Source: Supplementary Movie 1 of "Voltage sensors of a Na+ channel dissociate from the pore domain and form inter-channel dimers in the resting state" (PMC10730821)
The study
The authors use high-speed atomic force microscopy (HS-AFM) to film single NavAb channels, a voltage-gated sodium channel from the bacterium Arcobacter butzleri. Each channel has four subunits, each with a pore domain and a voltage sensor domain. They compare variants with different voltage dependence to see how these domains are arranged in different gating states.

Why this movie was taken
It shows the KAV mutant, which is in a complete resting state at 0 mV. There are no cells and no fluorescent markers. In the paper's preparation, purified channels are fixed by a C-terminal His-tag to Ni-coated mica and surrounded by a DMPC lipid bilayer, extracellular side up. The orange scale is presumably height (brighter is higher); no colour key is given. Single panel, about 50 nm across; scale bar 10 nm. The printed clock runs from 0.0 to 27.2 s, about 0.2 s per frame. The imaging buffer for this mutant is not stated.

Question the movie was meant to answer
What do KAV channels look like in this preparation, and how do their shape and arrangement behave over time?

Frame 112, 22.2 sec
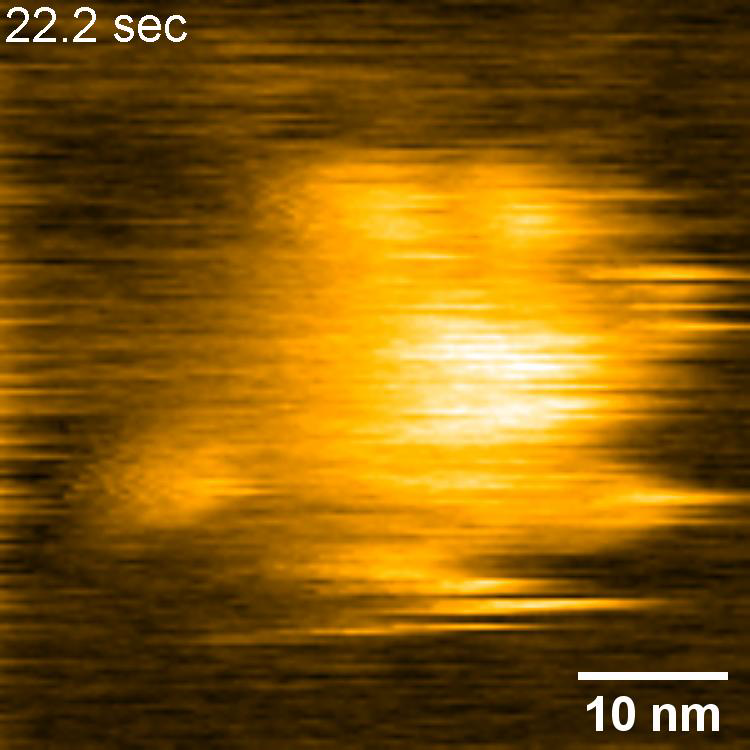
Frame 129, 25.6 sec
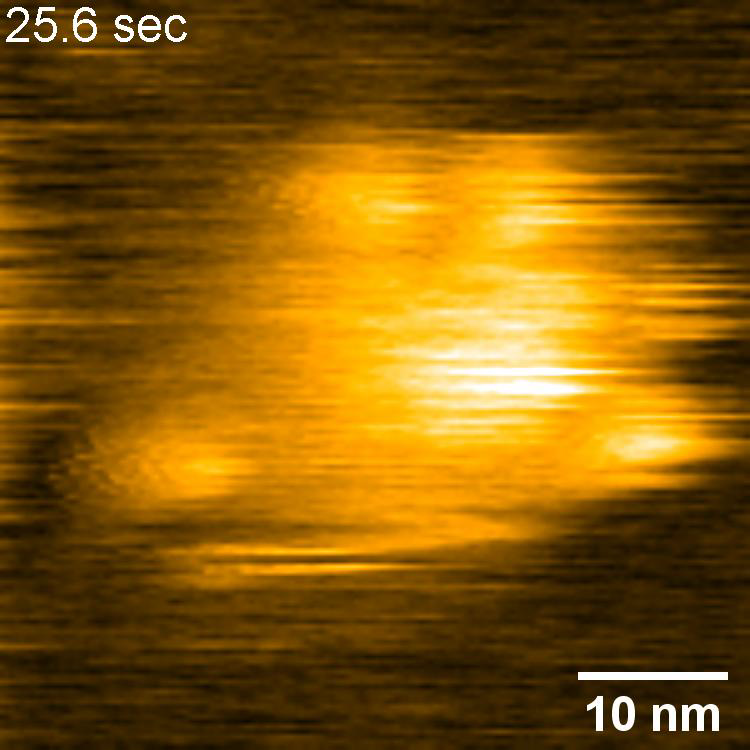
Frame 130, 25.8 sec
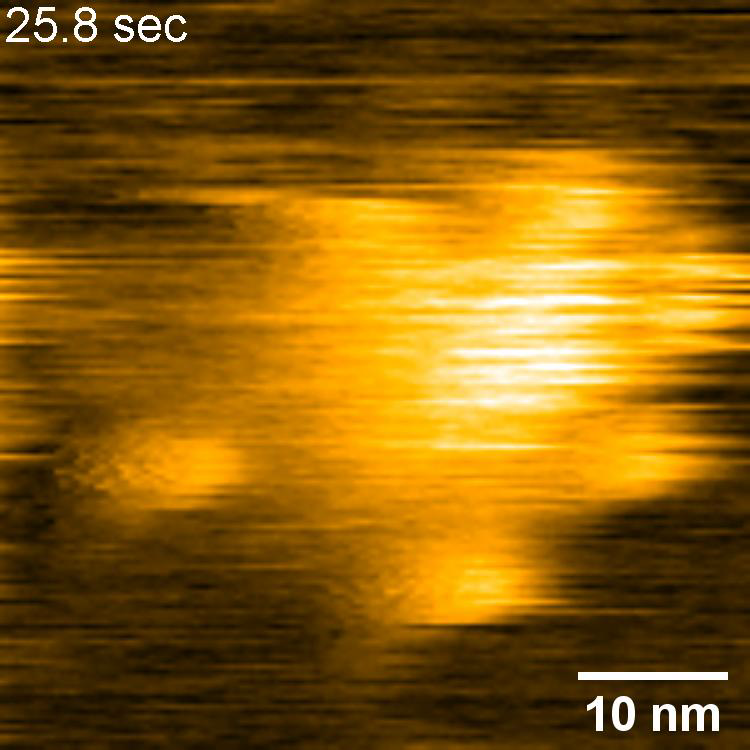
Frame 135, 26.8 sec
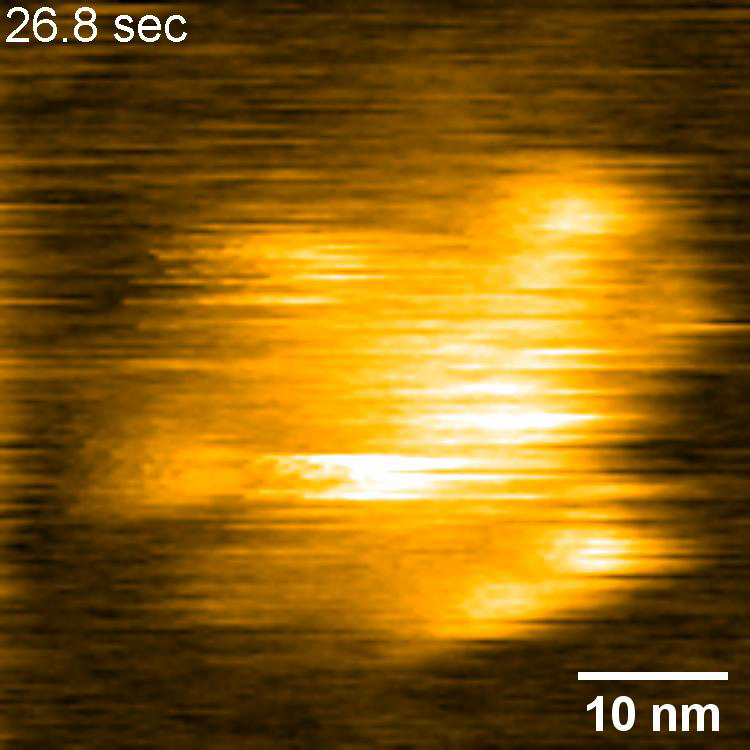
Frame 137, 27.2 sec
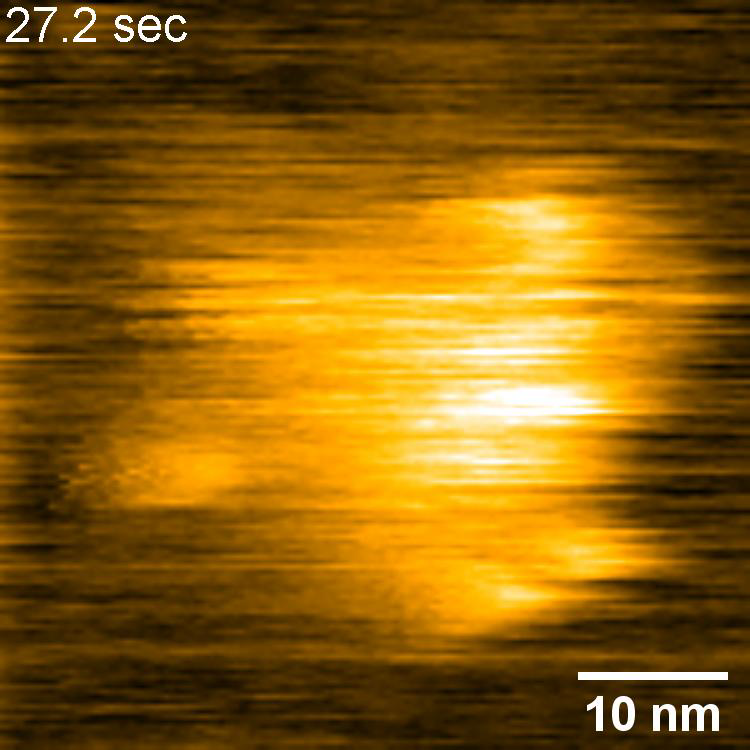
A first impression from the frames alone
Two edge particles sit closer together than the width of a NavAb tetramer. Seen: at 26.8 and 27.2 s two apices stand only about 6-8 nm apart (by eye), joined by raised material, whereas earlier contacts were usually 12-14 nm. The far-end pair also lies at only about 8-9 nm around 17-20 s. Established: NavAb with its VSDs packed around the pore is about 10 nm wide, and the pore domain alone is clearly narrower. Inference: two upright tetramers with all VSDs in place should not reach 6-7 nm. Either the apices are smaller bodies (pore domains whose VSDs have moved aside, or single VSDs or VSD pairs widened by the tip), or a channel is tilted, or one particle was recorded twice. This weakens the notes' whole-channel reading and bears directly on how resting VSDs sit around the pore.

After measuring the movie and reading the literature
Close bumps sit in a badly reconstituted cluster
In the last 3 of 137 frames of one movie, two bumps at the edge of one channel cluster stand only about 5-7 nm apart, but the authors already state that this mutant's four-part channels are unstable and the cluster is not properly seated in the membrane, so the spacing says little about how resting voltage sensors are arranged.

What could not be tested comes first. There is no simulated AFM of the candidate bodies, no pore-only construct, no raw height data and no second KAV cluster, so what the bumps are, and why they come close, is untested. What follows concerns one pair in one cluster, in 3 of 137 frames.

A complete NavAb channel is about 10 nm wide (established knowledge), so two upright ones should not stand 6 nm apart. On the near flank, apices that were 13.7, 11.7 and 13.4 nm apart in frames 130, 132 and 133 are 7.0, 6.1 and 5.9 nm apart in frames 135-137. Twelve processing settings give 5.2-7.2 nm, and injected pairs are recovered correctly at 6 to 12 nm. One result went against the method: a single synthetic bump also gives a second peak (8 of 8 runs per width), but a weak one, at 0.36-0.38 of the first; the real ratios are 0.69, 0.98 and 0.97. Looser thresholds also find close pairs in up to 41 frames, many of them probably streaks, so the event is not shown to be unique. The far pair is under 10 nm in 23 of 24 frames at 83-106 and in 7 of 10 opening frames, so close spacing is not confined to the end, and the first reader's 12-14 nm for earlier contacts does not hold there.

One particle recorded twice is unlikely: frames 136 and 137 show two humps on some shared scan lines. Frame 135 does not.

The source paper gives the plainer reason. KAV tetramers were too unstable and difficult to reconstitute, and Supplementary Fig. 1, from this movie, shows bumps about 9 nm apart and 4 nm high, too high for proper reconstitution. Movie 2 shows one KAV tetramer deforming, its nearest pieces about 3-4 nm apart. That tilted, raised or broken protein causes the 6 nm spacing is inference, and the height was measured on the far pair, not this one.

So the negative half of the reading, that these need not be whole upright channels, is supported for this pair. The positive half, that it bears on resting sensors around the pore, is not: no ring or sensor is resolved, and lateral scale cannot be checked without visible pore domains. Single sensors and sensor dimers are too small and low.

The nearest paper opened is the source itself. A hERG study also shows 3 nm bumps read as single subunits standing together. Only the 5-7 nm value for three frames is unreported, and it adds little.

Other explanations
(a) Pore domains with VSDs moved aside in properly inserted resting channels: fits a spacing under 10 nm and the paper's E32Q/N49K result, but the 3-4 nm height argues against proper insertion and no pore ring is resolved. About 0.1. (b) Single VSDs or VSD pairs: the two loops of one VSD are 3.2 nm apart, the published dimer parallelograms are a few nm across (Fig. 4), and inserted channels protrude about 1 nm, so 3-4 nm tall bumps 6 nm apart fit badly. Under 0.05. (c) One particle recorded twice: would need a jump of about 6 nm within roughly 10 ms (assuming evenly spread lines), the same way in 3 of 3 frames; same-line double humps in 136 and 137 and two separate particles in 130, 132 and 133 speak against it; frame 135 has no same-line double hump and is not excluded. About 0.05. (d) Whole tetramers with lateral scale error or interlocked corners: the paper rescaled its movies to a 3.3 nm PD spacing, but no PDs are resolved here to check the scale. It may cover the 8-9 nm far pair; for 6 nm it needs a 40-70 percent error. About 0.1.

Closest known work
Nearest: PMC10730821 (source, opened). Same: this cluster, a two-bump profile about 9 nm apart, the explanation of unstable, improperly reconstituted KAV. Left as new: only the 5-7 nm spacing of one pair in 3 frames. PMC10673230 (opened, passages): AFM of cell-free hERG shows uniform 3 nm protrusions read as single subunits that gather into dimers and tetramers. Same: about 3 nm bumps close together. Differs: other channel, blunt 8 nm tip, immobile particles. PMC9204084 (opened, passages): KcsA clustering by fluorescence, lipid-mediated; no AFM spacing in the passages read. PMC6487023 (abstract only, not opened): covalently linked NaChBac oligomers inherently unstable; no AFM mentioned.

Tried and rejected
All-peak nearest-neighbour histogram: dominated by scale-bar letters and centre streaks. Background-subtracted far-pair tracking: biased outward in early frames and erratic (2.7-22.7 nm) late; replaced by raw maxima for frames 1-10 and 83-106. Low-threshold peak pairs: rejected as proof, since one synthetic bump gives a false second peak in 8 of 8 runs; peak-strength ratio used instead. Two scripts returned nothing and were replaced. A closest-approach limit for the whole movie: not obtainable, as the count of close pairs runs from 3 to 41 frames with threshold. An earlier statement that the bumps separate again was dropped: the movie ends with them close.

